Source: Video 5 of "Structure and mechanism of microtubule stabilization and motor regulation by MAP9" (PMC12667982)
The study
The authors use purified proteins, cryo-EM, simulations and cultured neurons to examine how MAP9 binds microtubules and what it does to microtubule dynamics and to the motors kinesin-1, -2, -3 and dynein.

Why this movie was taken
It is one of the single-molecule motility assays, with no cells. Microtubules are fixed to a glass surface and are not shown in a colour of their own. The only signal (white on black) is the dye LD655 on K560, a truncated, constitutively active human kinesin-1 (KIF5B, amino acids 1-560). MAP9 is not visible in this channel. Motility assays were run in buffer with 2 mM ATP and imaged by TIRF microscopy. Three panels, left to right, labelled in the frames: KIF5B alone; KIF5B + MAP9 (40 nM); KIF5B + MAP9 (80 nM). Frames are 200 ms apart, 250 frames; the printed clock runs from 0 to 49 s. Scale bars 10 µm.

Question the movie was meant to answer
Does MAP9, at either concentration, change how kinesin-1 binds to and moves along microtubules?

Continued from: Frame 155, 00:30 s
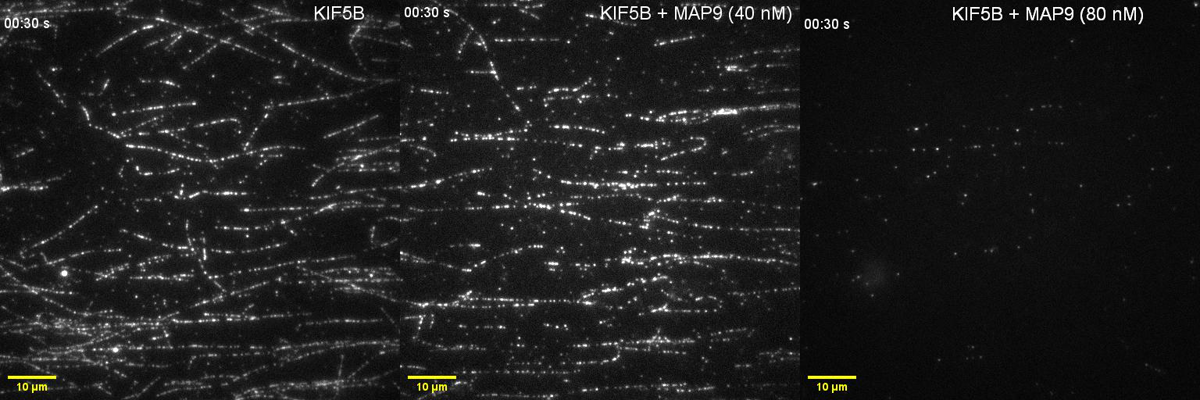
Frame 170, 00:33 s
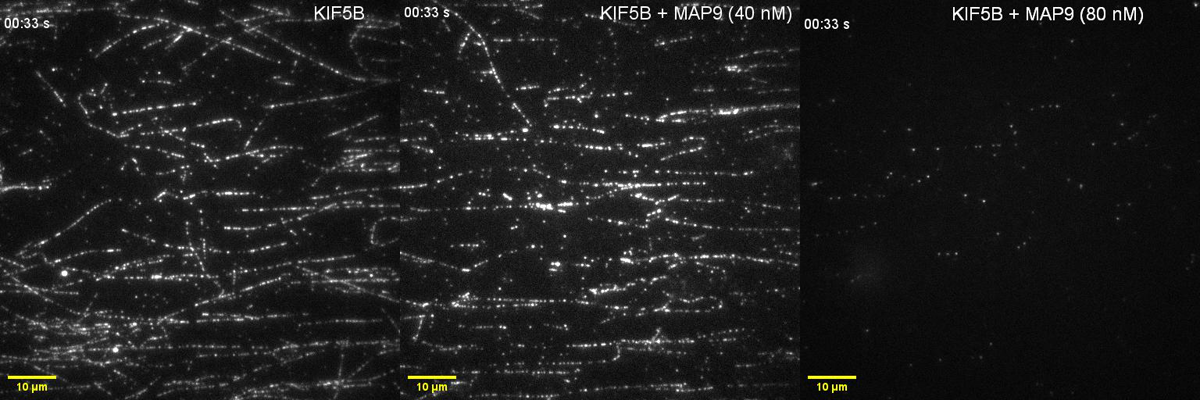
At 40 nM MAP9, kinesin-1 rebuilds the cluster on the left part of the long central track. From about 32 s motors crowd there into short bright pieces, while the descending branch running off the same track fades. Near 27 s the cluster had broken up as the branch was marked. Both lines stay exactly where they were, so motors are redistributing, not being carried by a filament that folds back. Several microtubules cross or run together at the cluster, and motors slowed at the crossing, or a patch repeatedly left open by MAP9, could gather them; the branch may simply lose motors by chance at the same time. Motors also mark the steep track near the top more fully.

At 80 nM, motors thin along the long upper row but mark a sparse row below its left end, so access stays rare and scattered.

KIF5B alone has lost about 40% of its starting signal, and motors again mark its kinked segment in place. Many of its motors still walk, in runs of one to a few micrometres at roughly 0.3-0.8 µm/s, pausing often; at 80 nM walking motors are fewer.

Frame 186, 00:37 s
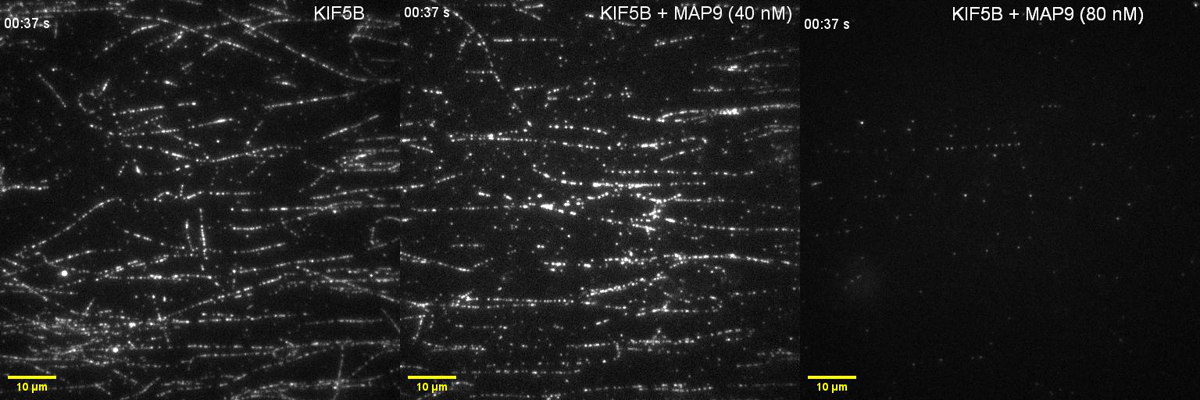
At 40 nM MAP9, kinesin-1 partly vacates and partly keeps its bright cluster. By about 35 s the cluster on the left part of the long central track has shortened, and motors mark the descending branch toward the central-right cluster. The branch partly breaks up, then is marked again by 37 s beside a still bright remnant. Cluster and branch can be loaded together, which fits independent landing, pausing and departure on neighbouring fixed microtubules. Motors also refill the curved left end of the track above and keep it beaded for about two seconds, so MAP9 leaves that stretch usable. Motors thin on the steep track near the top.

At 80 nM, scattered motors along the upper row become a fairly regular string over roughly 17 µm, too long for a motor to have walked at usual K560 speed, so landing at separate sites probably filled it. The row below its left end largely disappears, so access remains rare.

KIF5B alone is still well loaded though dimmer than at the start; motors mark both of its paired steep filaments, which have not shifted.

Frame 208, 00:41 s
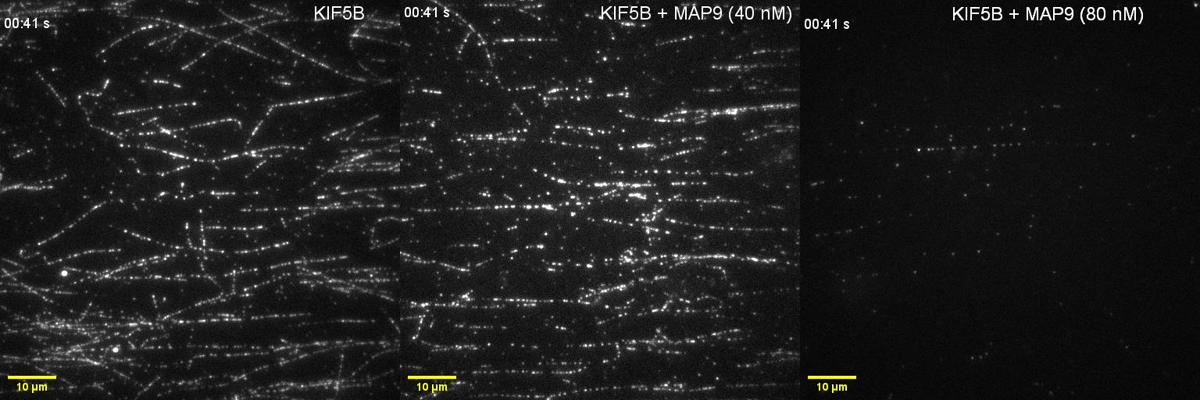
At 80 nM MAP9, kinesin-1 accumulates modestly on the long upper row and many of its motors stay put. About 20 spots mark the row through most of the interval, with brief surges near 40 and 41 s. At 41 s half of them have held their places for more than five seconds, and the surges come from newer spots added between them. The row therefore does not empty and refill: a core of stationary motors persists and others land and leave around it. Motors also mark a short sloping row above it and a faint row below its left end. Infrequent landing combined with long pauses fits this better than infrequent landing alone. The diffuse glow lower left fades, as expected of an out-of-focus aggregate drifting away.

At 40 nM, the descending branch is marked soon after 37 s, then thins, while the bright cluster on the long central track stays compact. The branch probably loses motors by detachment or walking. Meanwhile motors remain on the curved left end above.

With KIF5B alone, the slow fading has nearly levelled off. The steep central link empties near 40 s and regains a few motors by 41 s, and the paired steep filaments become less fully marked.

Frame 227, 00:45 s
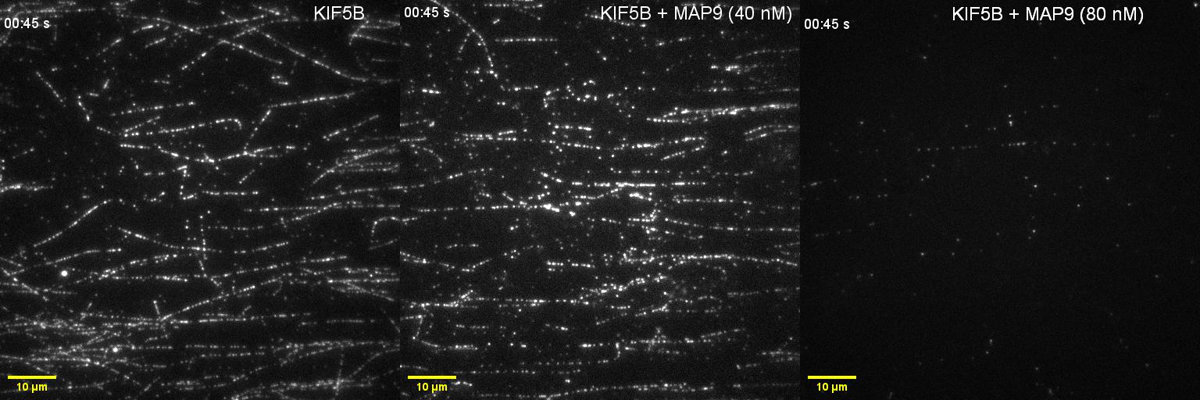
At 40 nM MAP9, kinesin-1 marks a microtubule folded back on itself. From about 43 s, motors bead a tight U-turn, a few micrometres across, that joins the right part of an upper central track to the sloping row beneath it, and it remains to 45 s. Those two rows are therefore arms of one bent filament. Motors had already outlined the same bend at several earlier times, so it is held in this shape and has been loaded again. Motors also mark more fully a sloping row rising from near the bright cluster on the long track to the track above, a separate filament crossing there, while the cluster stays bright and forks. Crossing microtubules may help to hold motors at the cluster.

At 80 nM, motors thin along the long upper row and scatter elsewhere. A steep group above that row lies on the upper part of the J-shaped microtubule and stays in place to the end of the interval, so access is rare but some motors are held for seconds.

With KIF5B alone, motors mark the steep link together with the ends of the filaments it meets, which outlines a hook-like corner seen earlier at the same spot. Nothing there has curled or moved.

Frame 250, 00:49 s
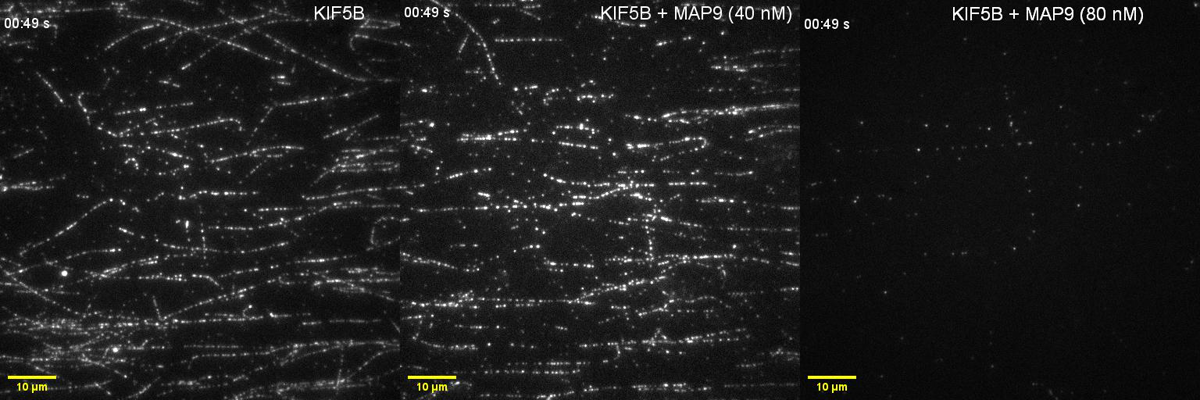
Kinesin-1 ends the recording with few motors at 80 nM MAP9, as it began, and with unchanged signal at 40 nM. With KIF5B alone it does not: motor signal on the microtubules has fallen by nearly half since the start, most steeply in the first ten seconds, through bleaching or net loss of bound motors. The 80 nM difference is thus sustained, but the initial difference between 0 and 40 nM has nearly closed.

At 80 nM, motors mark the steep row right of centre best near 47-48 s, then thin there while spots on the long upper row spread toward its right end, where they outline an upward curve. About half of the spots on the long row have stood in place for six seconds or more, so limited landing goes with motors that scarcely advance.

At 40 nM, motors mark a steep row, about 7 µm long, below the central-right cluster within the last second. Motors picked out part of this fixed line near 6 s, so separate landings, faster than one motor could walk it, explain the filling. The bright cluster on the long track breaks into beads while the sloping row beside it persists.

With KIF5B alone, the steep central link thins again without moving.

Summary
K560 dimers land on microtubules, step using ATP and detach, so occupancy reflects both landing and dwell. At 00 s motors load KIF5B-alone microtubules heavily, mark those with 40 nM MAP9 as sparser beads, and leave only scattered spots at 80 nM. Signal is constant at 40 and 80 nM to 49 s, but with KIF5B alone it falls by nearly half, fastest in the first 10 s, through bleaching or net loss. The filaments examined stay fixed; stretches fill and empty because motors come and go.

With KIF5B alone, many motors walk in one direction per filament, in runs of one to a few micrometres at roughly 0.3-0.8 µm/s, between pauses. With MAP9 a larger share stand still. At 80 nM, about half of the spots on the long upper row at 41 and 49 s had held their places for more than 5 s, and a few stayed for about 30 s, while others came and went within a second or two.

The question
The movie answers this partly. At 80 nM binding is severely reduced: about 0.2 spots per µm of visible track, against about 0.6 at 0 and 40 nM, and fewer than half as many landings lasting a second or more (2.2 against 5-6 per µm per minute; crowding undercounts the latter). At 40 nM the drop is clear only at the start, because KIF5B alone fades to a similar level. Movement also changes: the share of motor time spent advancing faster than 0.2 µm/s, after subtracting backward movement, is about 16%, 5% and 8% at 0, 40 and 80 nM, and advances above 0.5 µm/s fall from 6% to 2% and 1%. MAP9 therefore probably slows or stalls motors as well as limiting landing, and uniformly shorter dwells are not what is seen. Pauses also occur without MAP9, crowding biases the tracking, and there is one field per condition with unlabelled microtubules and unknown display scaling, so these sizes are provisional.

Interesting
1. Motors held in place at 80 nM. A motor meeting a MAP9-coated lattice may stall instead of falling off; inactive motors or attractive MAP9 contacts could also hold it. The related MAP7, which overlaps kinesin-1's binding site, lowers velocity, perhaps through pausing, and at near saturation reduces run frequency and length (PMC8985661). Moderate confidence in the pauses, low in the cause; track sparse K560 on labelled microtubules with labelled MAP9.

2. Motors between tracks fall about twentyfold at 80 nM, more than on the tracks that can be seen, and spots are about half as bright. If MAP9 acted only on the lattice, motors on glass should change little. Less labelled motor, blocked glass, MAP9 binding motors in solution or different scaling could explain it. Confident of the difference, not its cause; match display and motor concentration and test MAP9-K560 binding. At 40 nM brief landings on glass are instead about twice as frequent as with KIF5B alone.

3. At 80 nM motors use the same few tracks, including one J-shaped filament, throughout. These microtubules may have gaps in their MAP9 coat, or few microtubules may be present. Low to moderate confidence; image MAP9, tubulin and K560 together and map landings against MAP9 density.

